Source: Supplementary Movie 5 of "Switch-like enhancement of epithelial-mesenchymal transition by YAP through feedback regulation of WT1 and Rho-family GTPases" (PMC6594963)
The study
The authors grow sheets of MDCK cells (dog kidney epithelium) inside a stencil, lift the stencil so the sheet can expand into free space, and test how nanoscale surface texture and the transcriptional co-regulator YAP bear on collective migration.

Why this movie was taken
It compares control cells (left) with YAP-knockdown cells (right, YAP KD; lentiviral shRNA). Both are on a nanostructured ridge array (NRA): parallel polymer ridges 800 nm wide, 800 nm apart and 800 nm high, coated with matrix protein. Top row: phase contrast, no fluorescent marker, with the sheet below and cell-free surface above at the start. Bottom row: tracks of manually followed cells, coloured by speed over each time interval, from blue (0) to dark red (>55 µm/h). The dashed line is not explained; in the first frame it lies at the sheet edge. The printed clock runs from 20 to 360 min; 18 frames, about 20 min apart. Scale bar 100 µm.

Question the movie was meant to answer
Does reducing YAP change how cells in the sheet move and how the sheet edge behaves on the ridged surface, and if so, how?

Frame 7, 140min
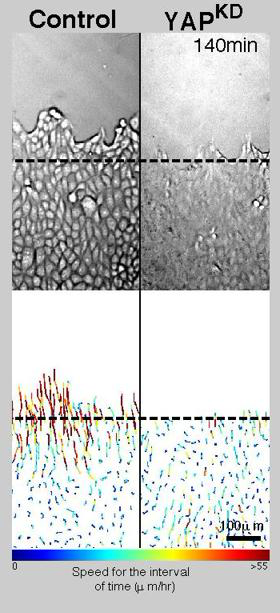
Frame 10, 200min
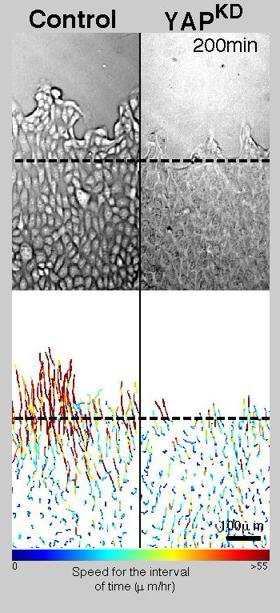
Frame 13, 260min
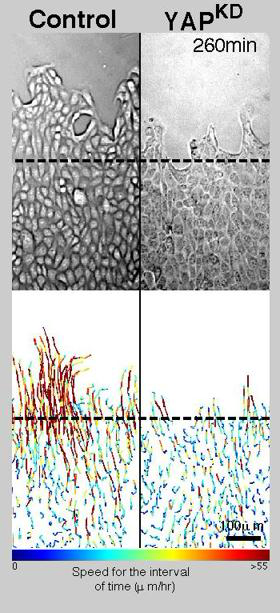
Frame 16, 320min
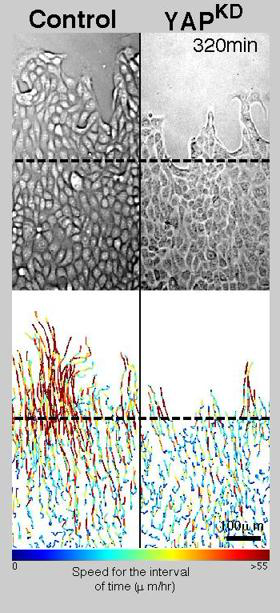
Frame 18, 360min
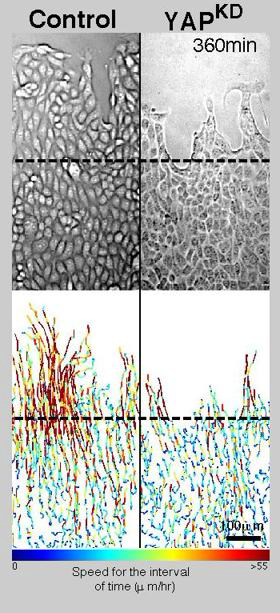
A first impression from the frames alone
Arcs stay pinned for hours although cells behind them move outward. Frames: the arcs remain near the starting line, and the one at the original notch slightly behind it, while deeper cells drift outward at about 10-15 µm/h and a patch behind the middle projection looks crowded. Inference: the margin acts like a restraint, so arrivals compact behind it. Excess contractility is supported by the broad advance of a ROCK-inhibitor-treated knockdown sheet in a companion movie. Weak grip or inherited edge shape is still possible.

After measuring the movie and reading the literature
Edge hollows stall while cells behind creep forward
In a sheet of kidney cells with reduced YAP, one of three hollows in the advancing edge stayed put for over two hours while cells behind it kept moving outward, but a hollow in a sheet with normal YAP did the same.

When a kidney-cell sheet with little YAP is released onto ridges, a few thin fingers grow out with smooth hollows between them. The first reader proposed that the hollows stay pinned and act as a restraint behind which arriving cells compact. The forces needed to test that were never measured here. Two checks that could be made went against it: cell counts do not rise consistently behind the hollows, and a hollow in an untreated control sheet stalls in the same way.

What is seen is narrower. One of three knockdown hollows, at the old starting notch, keeps its rim within about 3 um from frame 10 to 18, while cells behind it move outward at 8 to 15 um/h. The first band of tissue thins from about 45 to 25-30 um. Substrate drift is zero. The notch had moved forward about 30 um before it stopped. A second hollow stalls for about 80 min, and a third advances steadily at about 9 um/h. Sideways flow into a finger can take up part of the arrivals.

There is no independent untreated repeat. The knockdown control in movies 6, 8 and 11 overlaps this field. In the control sheet, one hollow rests at the line in frames 6-14 while cells behind it move at 8 to 24 um/h, then recovers. One Rac1-inhibited control hollow also rests. One knockdown hollow under TRIO inhibition retreats by eye, with no measurable flow behind. One under ROCK inhibition advances about 165 um in 220 min by eye, and the cells behind it also run faster, at 32 to 40 um/h near the edge. ROCK activity therefore matters to the sheet, but its place of action is unknown.

The source paper supplies most of the mechanism: actin and phospho-myosin in hollows on ridges, more phospho-myosin after knockdown, restored edge speed with ROCK inhibitor. I found no account of stalled hollows in the parts read.

The geometry also argues against a restraining margin. Tension along a hollow points toward the empty side and should pull the edge forward; in MDCK gaps such edges are the fastest. A stall needs absent crawling plus adhesion or rearward tissue tension. This is inference.

I judge this a modest case of known finger and edge mechanics, not a specific effect of YAP loss. Cutting stalled hollows in knockdown and control sheets with straight starting edges would decide: restraint predicts a surge of followers, an opposed purse string predicts retreat.

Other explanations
1) Low protrusion / Rac1 drive alone (25%). For: the paper ties YAP to Rac1; 1 of 1 Rac1-inhibited control hollow is still at y about 171-175 in frames 4-18 with cells behind at 6-9 um/h. Against: ROCK inhibition alone is followed by advance, though this may act through Rac1.
2) No role of YAP in the stall itself; knockdown only slows lateral closure (about 50%, compatible with the main explanation). For: 1 untreated control hollow at y about 167-172 in frames 6-14, cells behind at 8-24 um/h, later rising to about 150. Against: the other control hollow lies 20-30 px past the start line, and its fingers bridge it.
3) Excess-contractility restraint that compacts arrivals, the reader's version (10%). For: band thinning, ROCK result. Against: geometry, counts, control hollow.
4) Inherited edge shape (10%). For: the left arc lies at the starting notch. Against: the notch first advanced; the right arc arose elsewhere.
5) Drift or focus artefact: under 5% for the stall; about 50% for the crowded look.

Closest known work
Nearest opened: PMC4510701 Ravasio 2015 (passages). Same: MDCK edges, curvature, actomyosin cables in regions of this curvature, laser recoil. Differs: those regions move fastest in gaps; no YAP, no ridges.
PMC6594963, source (opened): myosin in hollows, pMLC up in KD, ROCK rescue; not the stall.
PMC6110746 Vishwakarma 2018 (passages): contractility and followers set leader spacing; peripheral cables break when a leader is induced.
PMC4831833 Kollimada 2016 (passages): starting shape affects speed; sharp convex vertices slow, concave intersections not.
PMC4309897, PMC12527913: abstracts in search only, not opened. Cables that prevent new leaders (Reffay) are remembered, not found: a lead only.
Left as new: a few measured stalled hollows on ridges, one in KD and one in control, with followers still moving.

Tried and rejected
Texture edge finder locked or failed on several columns. A common automatic rim detector failed on most companion panels, and on the main left arc, because of background gradients and the dashed line, so companion rim positions are by eye. Arc-narrowing measurement failed its threshold; a second try gave mixed results, outer chord near-constant (about 166-190) and no reliable narrowing at y 165, so purse-string shortening is not shown. Track components merge. Phase-correlation drift was contaminated by fingers. The KD control clip was rejected as a replicate. Pixel flow behind the ITX3 hollow was zero, against follower convergence as a general KD feature, although that panel is defocused.

